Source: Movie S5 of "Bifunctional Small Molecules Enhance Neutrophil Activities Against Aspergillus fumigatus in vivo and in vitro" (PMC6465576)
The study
The authors test small molecules with two linked parts, one binding the fungus Aspergillus fumigatus and the other, a formyl peptide (fMLP), binding the receptor FPR1 on human neutrophils. They use microfluidic devices, zebrafish larvae and patient cells.

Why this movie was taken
It belongs to the hyphal tip assay, in which fungus grows for 18 h before meeting neutrophils and growing hyphae are confined in channels. This movie is the treated case, with C-016 (amphotericin B linked to the formyl peptide; 100 nM in the matching figure); Movie S4 is listed as neutrophils with hyphae, with no compound named. Red: A. fumigatus expressing cytosolic RFP. Blue: primary human neutrophils stained with Hoechst (DNA). Grey: transmitted-light view of the device. Single panel; printed clock 0.0 to 18.0 h, 73 frames, so about 15 min apart. Scale bar 100 µm.

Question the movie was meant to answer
How do neutrophils and hyphae behave over time in the channel when C-016 is present, and does the hyphal tip's growth change?

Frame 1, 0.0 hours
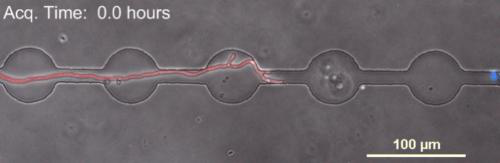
A hypha of *Aspergillus fumigatus* and human neutrophils share a narrow channel, so they can meet only along its length. The hypha grows at its tip, where vesicles deliver new membrane and wall, and it branches to make further tips. It is far too long for one neutrophil to engulf; in other work, neutrophils attack hyphae by crowding onto them and releasing oxidants, granule contents and sometimes DNA traps. C-016 is designed to mark this target: its amphotericin B part should bind ergosterol in the fungal membrane, leaving the formyl peptide to engage FPR1, which drives neutrophil migration and activation. The movie tests whether recruitment follows and the tip stops.

At the start, the fungus looks intact and well established. Cytosolic RFP runs unbroken through three chambers, as expected if the membrane still holds its cytoplasm, and the hypha has put out a short branch in the third chamber. Its leading end, with fine processes, has entered the next constriction; one frame cannot show whether it is extending. The only clear Hoechst-stained nucleus lies about 200 µm ahead, beyond the fifth chamber, so no labelled neutrophil has made contact. The granular material in the fourth chamber lacks both labels and remains unidentified, possibly debris or an unstained cell.

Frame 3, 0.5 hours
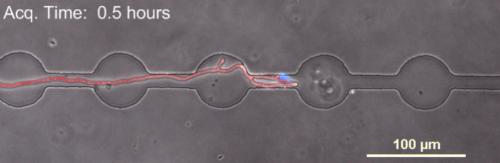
The neutrophil has found the hyphal tips, and their extension has slowed sharply or paused. The nucleus seen beyond the fifth chamber at the start is gone from there, and by 0.3 h one sits against the tips. If it is the same cell, it covered about 200 µm in 15 minutes, at least 13 µm/min, typical of actin-driven neutrophil crawling. The approach fits FPR1 guidance by C-016, but fungal cues or chance migration along a one-way channel could also explain it.

The fungus was growing: its fine leading processes were two branch tips, and both advanced roughly 20 µm in the first 15 minutes. In the next 15, with the neutrophil pressed between them, the lower tip gained almost nothing; the upper, partly hidden by the nucleus, shows no clear advance. The neutrophil stays put, suggesting adhesion, and may be releasing oxidants and granule contents onto the tips. Cytosolic RFP remains continuous, so this looks like growth arrest without lysis, though one interval cannot show it will last.

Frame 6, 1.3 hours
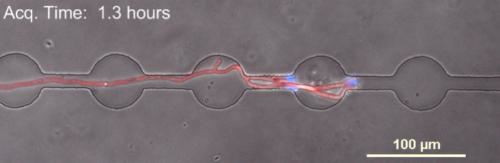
The fungus has escaped the first neutrophil, so the pause noted at 0.5 h was brief, not a lasting arrest. The lower tip advanced roughly 15 µm by 0.8 h and another 30 µm by 1.0 h, then appears to fork inside the fourth chamber. Strong cytosolic RFP fills the new segment, so polarized growth continues with no sign of leakage. In other work, neutrophil contact can halt one tip while new branches form; that could explain this fork, though ordinary branching could too. The upper tip, beside the neutrophil, shows no clear advance, hinting that inhibition is local.

The first neutrophil stays at the chamber entrance. Hoechst now lies on both sides of the hypha: either its lobed nucleus straddles the filament or another cell has joined it. A further neutrophil, beyond the fifth chamber at 1.0 h, apparently crawled about 100 µm to meet the new tips by 1.3 h. Arrival again at the tips favours guidance, but cannot separate C-016 from fungal or neutrophil-derived signals.

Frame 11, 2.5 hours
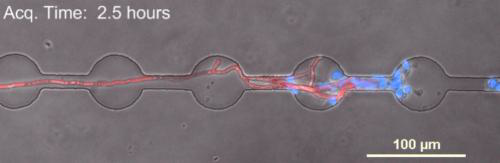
The neutrophils have shifted from single arrivals to mass recruitment, resembling swarming. Cells enter from ahead of the fungus a few at a time until 2.3 h. Then, within 15 minutes, Hoechst-stained nuclei pack the constriction beyond the fourth chamber and spill into the fifth, with more following. In other work, activated neutrophils release LTB4, which recruits further cells and could explain this acceleration. C-016 on the hypha may start or strengthen it through FPR1, but this movie alone cannot show its share.

The leading tips slow sharply as the cells gather: RFP mixed with the nuclei suggests perhaps 25 µm of advance since 1.3 h, against about 30 µm in 15 minutes earlier. The fungus answers by branching. A new branch crosses the fourth chamber, visible by 2.0 h and at the wall by 2.5 h, and a fan of thin, faintly labelled processes about 15 µm long appears beside the first neutrophil, where the upper tip was held. These fit the evasive branching seen close to neutrophil contacts in similar channels (PMC5261818). The fan does not lengthen between 2.0 and 2.5 h, so inhibition still looks local.

Farther back, RFP falls at 2.5 h to about a quarter of its level over some 50 µm, ending abruptly at the third-chamber branch. A septum there that briefly holds back the cytoplasm, vacuolation or early damage could explain this.

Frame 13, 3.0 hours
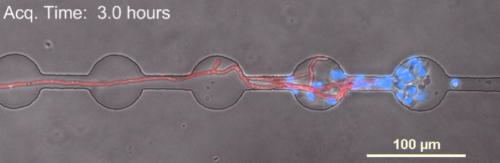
The neutrophils now build a multicellular plug ahead of the fungus, consistent with the swarming suggested earlier. Nuclei in the fifth chamber increase from a handful to a dozen or more, although no hypha is visible there. Cells may be following signals from other neutrophils, or queuing because the constriction is full. Some cells reposition within the fourth chamber, and nuclei now lie nearer the base of the new branch.

Within the plug, RFP shows no clear advance and none emerges into the fifth chamber, so the leading tips appear held by chemical attack, physical obstruction or both. The branch in the fourth chamber, with few cells near its tip, still grows: it turns along the wall and gains roughly 5–10 µm, mostly after 2.8 h.

Farther back, the RFP gap largely refills by 3.0 h, leaving only a narrow dim spot, so cytoplasm can still move through this hypha. The refilling does not mean the older hypha is unharmed. By 3.0 h its RFP has fallen by about a fifth from the 1.0–2.3 h level along its whole visible length, while the fungus from the third-chamber branch forward barely changes. A selective loss argues against fading of the label and suggests cytoplasm is starting to leave or dilute.

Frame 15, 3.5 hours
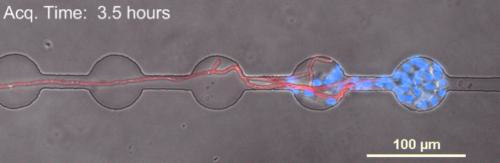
The neutrophils recruit in a second burst, and the cluster now fills the fifth chamber. Their number there barely changes until 3.3 h, when cells are mainly spreading apart and two nuclei approach from ahead. By 3.5 h the area covered by nuclei has roughly doubled, to about two dozen cells, and the approach channel has emptied. Stepwise arrival fits relayed signalling such as LTB4, but uneven cell supply along the channel would look similar. Most newcomers touch no visible hypha, so they are probably responding to neutrophil-derived or diffusing cues.

Nearer the fungus, the group in the fourth chamber grows while nuclei in the constriction dip at 3.3 h and partly refill, so some cells have probably squeezed through. The leading tips still show no advance. The wall-hugging branch gains only about 5 µm and now nears this group, giving a test of whether contact stops it.

The older hypha keeps losing RFP, to about 60% of its earlier level, evenly along some 200 µm, while the fungus ahead of the third-chamber branch holds steady. No neutrophil has reached that older stretch. Its loss therefore needs a cause other than local neutrophil contact: C-016's amphotericin B making the membrane leaky, cytoplasm withdrawing, or damage farther back out of view.

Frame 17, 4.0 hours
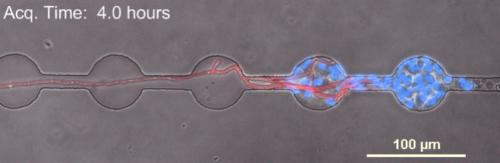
The neutrophils now surround the branch in the fourth chamber instead of gathering on one side. By 3.8 h the cluster on the side nearest the plug has loosened, and nuclei lie on both sides of the branch; by 4.0 h they also line the wall beside its tip. Redistribution and new arrivals through the constriction probably both contribute.

This begins the contact test raised at 3.5 h: the branch shows no clear advance, having gained about 5 µm in the previous half hour. That fits local inhibition, though it was already slowing and the wall may hinder it. Its RFP also looks weaker, which could mean cytoplasm withdrawing, early damage or cells obscuring it.

The fifth chamber stays packed while a few nuclei collect at its entrance, so recruitment continues into a nearly full space. The leading tips remain held. Neutrophils have not passed the fourth chamber's rear mouth, perhaps because hyphae crowd that constriction. Behind it the older hypha is nonetheless emptying: its RFP is down to about 40%, and a step in brightness is re-forming at the base of the third-chamber branch. The fungus ahead of that step keeps its RFP, as if a septal plug were starting to separate the two.

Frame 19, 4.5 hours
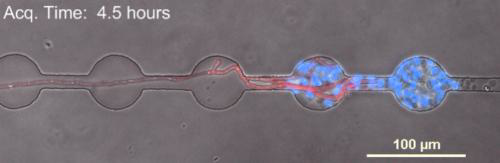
The neutrophils now tighten their hold more than they expand it. The last labelled cells in the approach channel move up to the fifth chamber's entrance by 4.5 h with no clear replacements, so either supply or space is limiting recruitment. Inside that chamber the cells keep rearranging and leave a small gap between nuclei, so the plug is still motile.

In the fourth chamber, nuclei crowd closer around the branch, which shows no clear advance for a second half hour. That strengthens the contact-inhibition reading, though the wall remains a possible obstacle. Its RFP persists and is easier to see at 4.3 h, so cells covering it probably explain at least part of the earlier weakening. The leading tips also remain held.

A pale, elongated Hoechst signal lies at the rear mouth beside the hyphae, perhaps a nucleus squeezed there or released DNA. Farther back, the older hypha has lost about 70% of its RFP, evenly through the first, second and third chambers up to the branch. An even loss over this length fits connected compartments draining together, or a membrane leaking all along, better than one local wound.

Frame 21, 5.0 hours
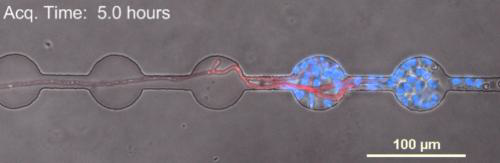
The neutrophil plug loosens on the side away from the fungus while cells keep gathering around the hyphae. In the fifth chamber, gaps open between nuclei by 4.8 h, and by 5.0 h the entrance side has cleared. One nucleus lies out in the approach channel at 4.8 h and three by 5.0 h. These could be newcomers reaching a space just vacated, or cells leaving the cluster; 15-minute steps cannot tell. Dispersal would fit a fading attractant or receptors that have stopped responding to it, but that remains a guess.

Nuclei spread more evenly through the fourth chamber, including the side opposite the branch, and cover more of it, so some cells have probably moved forward through the constriction. The branch shows no clear advance, and its RFP is broken up among overlying nuclei. No RFP enters the fifth chamber, so the leading tips remain held, although crowding could hide small advances. Pale Hoechst signal persists at the rear mouth, but neutrophils still do not clearly pass it. Behind the third-chamber branch only about a fifth of the original RFP is left, and the hypha keeps its outline without visible rupture, so this is slow emptying rather than a burst.

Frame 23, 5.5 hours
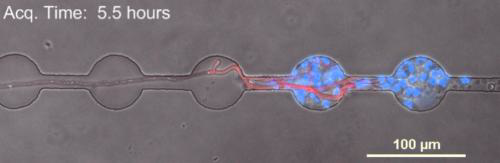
The neutrophils are pushing toward the older hypha while the rear of the plug reorganises. Behind the fourth chamber, Hoechst signal moves from the mouth to roughly 20 µm inside the constriction by 5.5 h, probably a nucleus squeezing between the hyphae. A faint bulge at the third chamber's mouth could be a leading cell edge. This favours a squeezed cell over free DNA for the pale signal noted at 4.5 h, and means the hyphae no longer block passage. The hypha these cells are heading for has already lost more than four fifths of its RFP.

In the fifth chamber, nuclei refill the entrance side by 5.3 h as the approach channel drops from three to one, suggesting that at least some of those cells were entering. The area the nuclei cover there stays about the same, so others probably moved forward. A smooth, pale Hoechst patch there grows clearer by 5.5 h and excludes intact nuclei: perhaps decondensed DNA from a dying or NET-releasing cell, or a swollen cell cluster.

The leading tips remain held, and the fourth-chamber branch, largely hidden, shows no clear advance.

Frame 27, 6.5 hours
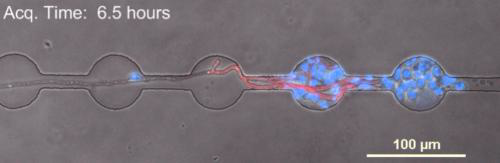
At least one neutrophil now appears to be patrolling the older hypha well behind the cluster. A nucleus stays in the constriction between the third and fourth chambers until 6.3 h; by 6.5 h it is gone and one sits against the hypha at the second chamber's mouth. If this is the same cell, it crawled roughly 130 µm in 15 minutes, about 9 µm/min, though arrival from the fungus's rear is possible. It passed or ignored the third-chamber branch, which shows no clear growth despite having no neutrophil on it, so contact may not explain every stalled tip.

The older hypha keeps its outline, but its RFP reached background by about 6.0 h, half an hour before this first visible neutrophil contact. Direct attack on this stretch therefore did not empty it. In other work, liposomal amphotericin B can make A. fumigatus hyphae vacuolate and sometimes lose cytosolic fluorescence over a couple of hours (PMC12884456), so C-016's amphotericin B is one candidate; withdrawal of cytoplasm, or damage out of view, are others.

In the fifth chamber, cells keep exchanging positions and gather at the entrance. The pale Hoechst patch persists, but nuclei encroach on it at 6.0 h and it shows no net spread, giving little support for expanding NETs. The leading tips remain held.

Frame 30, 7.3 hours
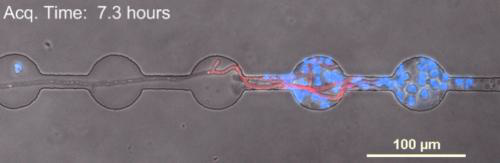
A neutrophil is searching the older hypha without settling on it. The lone nucleus moves forward into the third chamber by 6.8 h, returns to the second by 7.0 h and reaches the first by 7.3 h. If this is one cell, it covers roughly 65–95 µm per interval, about 4–6 µm/min, and often lies off the filament. This segment, nearly devoid of RFP, apparently offers little to hold it, perhaps because it presents few activating or adhesive cues. The reversal also argues against a steady gradient drawing it toward the cluster.

The RFP edge near the third-chamber branch stays sharp and fixed. That favours cytoplasm sealed behind a septum over ongoing leakage, though the septum itself is not visible.

The fifth-chamber neutrophils keep rearranging and look rounder, with gaps between them, but their nuclei cover about as much area as before. With two nuclei still in the approach channel, net dispersal is unproven. The pale Hoechst patch shrinks by 7.3 h, further weakening an expanding NET. Hoechst again enters the constriction behind the fourth chamber, while a dark, unlabelled body, perhaps a dying or unstained cell, builds up at the third chamber's mouth. The leading tips and both branches show no clear growth.

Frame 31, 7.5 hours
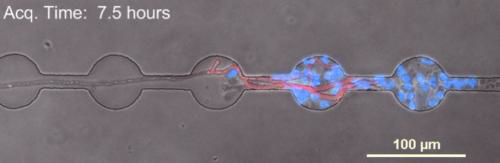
Neutrophils have now reached the RFP-bearing hypha in the third chamber. The nucleus in the constriction behind the fourth chamber is no longer there, and one lies about 35 µm farther back, against the hypha beside the branch. A cell squeezing through is the simplest explanation. The searching neutrophil has also left the first chamber, and returning here would take about 220 µm in 15 minutes, or 14 µm/min. That is fast but possible; it may instead have left the field. The contact is with fungus that still holds cytoplasm, so whether the cell stays will test the idea that the emptied segment offers little to hold it. The branch has not grown, and its RFP persists.

The dark, unlabelled body beside this nucleus extends farther into the chamber, so it may be cell material pushed through the constriction.

In the fifth chamber, neutrophils rearrange and leave gaps, while nuclei line up at its entrance and in the approach channel. Arrival and departure remain indistinguishable. The pale Hoechst patch is no longer distinct, and the leading tips show no advance.

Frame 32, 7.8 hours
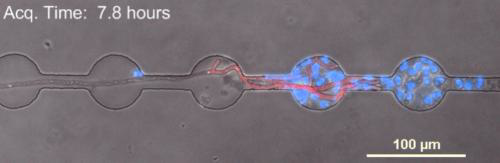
A neutrophil did not stay on the RFP-bearing hypha, so retained cytoplasm alone is not enough to hold one. The nucleus beside the third-chamber branch is gone, and one now sits at the near mouth of the second chamber. If this is the same cell, it crawled about 95 µm, or 6 µm/min, matching the earlier searching pace. This weakens the idea that only the emptied segment fails to retain cells; a lone neutrophil may lack the signals that keep the swarm together. The contacted branch keeps its outline and RFP, without visible damage or growth. The dark, unlabelled material has spread through the third chamber, more like loose debris than one cell.

Behind the fourth chamber, stretched Hoechst signal reaches about 25 µm into the constriction, probably another nucleus squeezing between hyphae.

At the fifth chamber, the row at the entrance has broken into three separate nuclei in the approach channel, leaving a gap. Some cells probably entered while others shifted outward. The leading tips remain held.

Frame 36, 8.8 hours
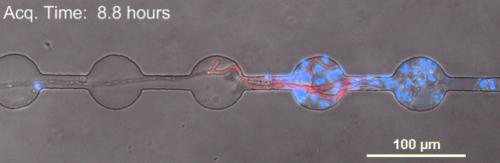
The neutrophils divide into a settled group on the hyphae and a restless one away from them. From 8.0 h the cells around the fourth-chamber hyphae, and those wedged in the constriction behind it, hold nearly fixed positions, which fits firm adhesion to fungus but could also be exhaustion. At the far end of the plug, cells keep exchanging places. About five nuclei line the approach channel at 8.0 h; by 8.3 h only two remain there, and cells in the fifth chamber have drawn together toward the fungus, clearing the entrance side. By 8.5 h three nuclei line up at the entrance, but by 8.8 h that stretch is empty and two lie about 40 µm farther out. Outward crawling is the simplest reading, though the three could have entered as two newcomers arrived.

The clearing exposes the pale Hoechst patch again, so its apparent loss at 7.5 h was probably cells covering it. Its persistence without spread fits static DNA or a dead, swollen cell better than an advancing NET.

The searching neutrophil lingers in the second chamber, partly off the hypha, then crosses about 65 µm between 8.3 and 8.5 h to reach the first by 8.8 h, again without settling. A compact nucleus sits about 25 µm into the constriction behind the fourth chamber. The leading tips and the third-chamber branch show no growth.

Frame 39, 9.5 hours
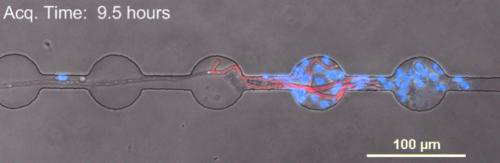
The neutrophils at the far end of the plug are still being drawn back to it, so the departure I favoured at 8.8 h was not a lasting escape. The pair in the approach channel moves about 20 µm inward by 9.0 h. By 9.3 h only one remains outside, while an extra nucleus lies just inside the fifth chamber, so one probably entered. Two nuclei sit outside again at 9.5 h, by exit or new arrival. This back-and-forth fits an attractant that is still present but shallow, though random crawling is possible. The pale Hoechst patch stays put but dims while intact nuclei keep their brightness, so its DNA may be slowly dispersing or being digested.

The lone searcher has slowed: it goes forward about 35 µm from the first chamber by 9.3 h, then back about 10 µm, mostly along the wall rather than the hypha. The nucleus in the constriction behind the fourth chamber barely moves and may be wedged there.

The fungus shows no growth at the leading tips or the third-chamber branch, and the remaining RFP persists: arrest, still without evident killing of this segment.

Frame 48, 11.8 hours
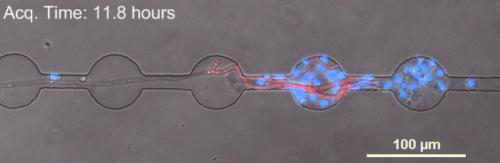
The neutrophils away from the fungus now stop moving too, hours after those on it. Cells around the fourth-chamber hyphae have held position since about 8 h. In the fifth chamber, those by the far wall settle by about 10 h, and those facing the fungus change places until 10.5 h, then keep almost the same arrangement from 11.0 h. In the approach channel, the pair at 9.5 h becomes one rounded nucleus slightly farther out by 10.0 h, which then stays put. The lone searcher backs about 25 µm to the first chamber's mouth by 10.0 h, returns most of the way by 10.3 h, then hardly moves.

The order suggests two causes. Early stopping on the hyphae fits adhesion and attack, whereas isolated and crowded cells stopping within about an hour of each other fits a shared cause such as ageing, nutrient loss or a fungal toxin. Nuclei remain compact, so exhausted and dying cells look alike here. The pale Hoechst patch, by contrast, fades almost to background by 11.8 h.

A late exception is a nucleus seen about 30 µm into the constriction behind the fourth chamber by 11.0 h, which then stays there.

The fungus shows no growth and keeps its RFP. Whether its tips resume without motile neutrophils will show how durable the arrest is.

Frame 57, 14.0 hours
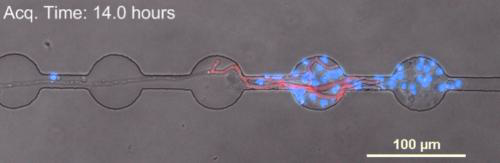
Some neutrophils are still motile and recruitable, so the shutdown I described at 11.8 h was only partial. A newcomer appears in the approach channel at 12.0 h. By 12.5 h both it and the rounded cell that had been still are at the fifth chamber's entrance, the latter having moved roughly 15–20 µm. That cell either resumed crawling or was pushed; the pair then stays there.

Within the chamber, neutrophils facing the fungus keep rearranging and draw together at its mouth by 14.0 h, while those by the far wall hardly move. This split weakens a uniform toxin or nutrient failure. It fits cells of differing age or health, with hyphal or neutrophil-derived signals probably still engaging those nearest the fungus. The lone searcher stays put, exhausted or dead.

The fungus has not exploited this decline. Its leading tips show no clear advance, and the fourth-chamber branch is easier to see by 14.0 h, probably uncovered by shifting cells, with RFP retained.

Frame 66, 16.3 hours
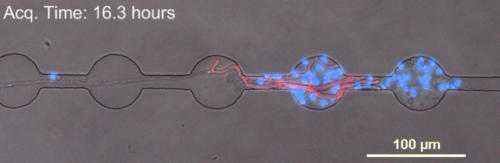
The tips stay arrested even after neutrophils withdraw from their ends, the strongest evidence here that the block is not just a physical plug. By 14.5 h the nucleus beside the tips has moved about 10 µm to the fifth chamber's mouth. By 15.0 h the tips lie clear of overlying nuclei, and they show no advance through 16.3 h. Neutrophil bodies, unlike nuclei, are unlabelled and may still touch them, but lasting injury, C-016's amphotericin B or spent nutrients fit better. At least one tip keeps RFP to its end, so arrest does not require lysis there; a neighbouring process looks nearly empty, suggesting local loss of cytoplasm.

From 15.0 h the neutrophils barely move, so the activity I described at 14.0 h has mostly faded near the fungus too. One exception appears between 16.0 and 16.3 h: a nucleus separates from those wedged among the hyphae and shifts roughly 10 µm toward the tips, so some cells probably remain alive. The lone searcher and far-wall cells stay put.

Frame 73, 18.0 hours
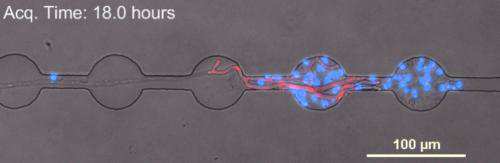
The system ends in a standstill: the neutrophils are almost motionless and the fungus stays arrested. Nuclei in both packed chambers keep their arrangement, and the lone searcher does not move. The nucleus that shifted at 16.3 h drifts only a few micrometres toward the channel wall, too little to show active crawling, so few cells now show signs of life. Exhaustion and death still look alike, because the nuclei remain compact.

The leading tips and both branches do not advance even as the neutrophils fall still, so continued crawling is not needed to hold them. RFP persists in the hyphae from the third chamber forward, though the leading ends look pale and patchy. Some segments therefore still hold cytoplasm, and might be dormant or injured rather than dead.

Over the whole movie, growth stalled as neutrophils massed and did not visibly resume. In the companion movie without the compound, hyphae in the same kind of channel passed a handful of neutrophils and left the field by about 3.5 h, so confinement alone does not stop them. The contrast fits C-016 strengthening recruitment or attack. It cannot separate that from amphotericin B acting directly, or from a different supply of neutrophils.

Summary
*Aspergillus fumigatus* extends at hyphal tips, which human neutrophils must attack from outside because a hypha is too long to engulf. A neutrophil reached the leading tips by 0.3 h. They paused around 0.5 h, but at least one escaped and grew on at about 80 µm/h until 1.3 h. Between 2.3 and 3.5 h, neutrophils arrived in bursts and packed the chambers around and ahead of the fungus, resembling relayed swarming. The leading tips gained only about 25 µm more and stalled as this mass formed, while a fourth-chamber branch kept growing until about 3.5 h and then stopped as cells surrounded it. From about 3 to 6 h, the older hypha steadily lost its cytosolic RFP but kept its outline, while the segment from the third chamber forward stayed labelled. A lone neutrophil, first seen there at 6.5 h, searched the emptied hypha without settling. Neutrophils on the fourth-chamber hyphae settled by about 8 h and most others by 11 h, with some activity until about 16 h. No tip visibly resumed by 18.0 h.

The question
Partly answered. With C-016 present, neutrophils gathered at the hyphal front, and visible tip growth slowed and then stopped. The first contact (0.3–1.0 h) gave only a brief pause, whereas the mass arrival (2.3–3.5 h) coincided with lasting arrest. Frames from 15.0 to 18.0 h show that arrest persisted after nuclei moved off the tips and neutrophils fell still, although unlabelled cell bodies may have remained in contact. Retained RFP means arrest without complete lysis, not proof of survival. Movie S4, listed without a compound, differs strikingly: only about four or five neutrophils reached the fungus, and a tip ran past them at roughly 90 µm/h and left the field by 3.5 h. The contrast fits stronger recruitment and growth inhibition with C-016. It is one channel each, however, and neutrophil supply may differ. Showing cause needs C-016 and amphotericin B without neutrophils, an FPR1 blocker and replicate channels.

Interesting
1. The older hypha emptied of RFP evenly over some 200 µm, from about 3 to 6 h, up to a sharp, fixed edge near the third-chamber branch. A dim gap ending at the same place appeared at 2.5 h and largely refilled by 3.0 h. No neutrophil was seen on this stretch until 6.5 h, so local attack did not empty it. A plugged septum may have sealed off the front from leaking or vacuolated fungus. The loss is clear; the cause is a moderate-confidence guess. In other work, liposomal amphotericin B can cause vacuolation and loss of cytosolic fluorescence (PMC12884456). Septum and membrane-integrity dyes, C-016 alone, and a mutant lacking Woronin-body plugs could test it.

2. The third-chamber branch showed no clear growth from the early frames, before any neutrophil reached it, while the leading tips nearby still grew fast. Normal dominance by the leading tips could explain this better than amphotericin B, which in other work at inhibitory doses stopped hyphae within 15 minutes (PMC12884456). The stall is fairly certain, its cause is not. C-016 or amphotericin B alone, without neutrophils, and fresh medium would help separate them.

3. A smooth, pale Hoechst patch appeared among fifth-chamber neutrophils by 5.5 h, did not spread, and faded almost to background by about 12 h, while intact nuclei kept their brightness. It could be released DNA slowly digested or dispersing, or a swollen dead cell losing its DNA; confidence is low. A cell-impermeant DNA dye, citrullinated histone staining and DNase could distinguish them.

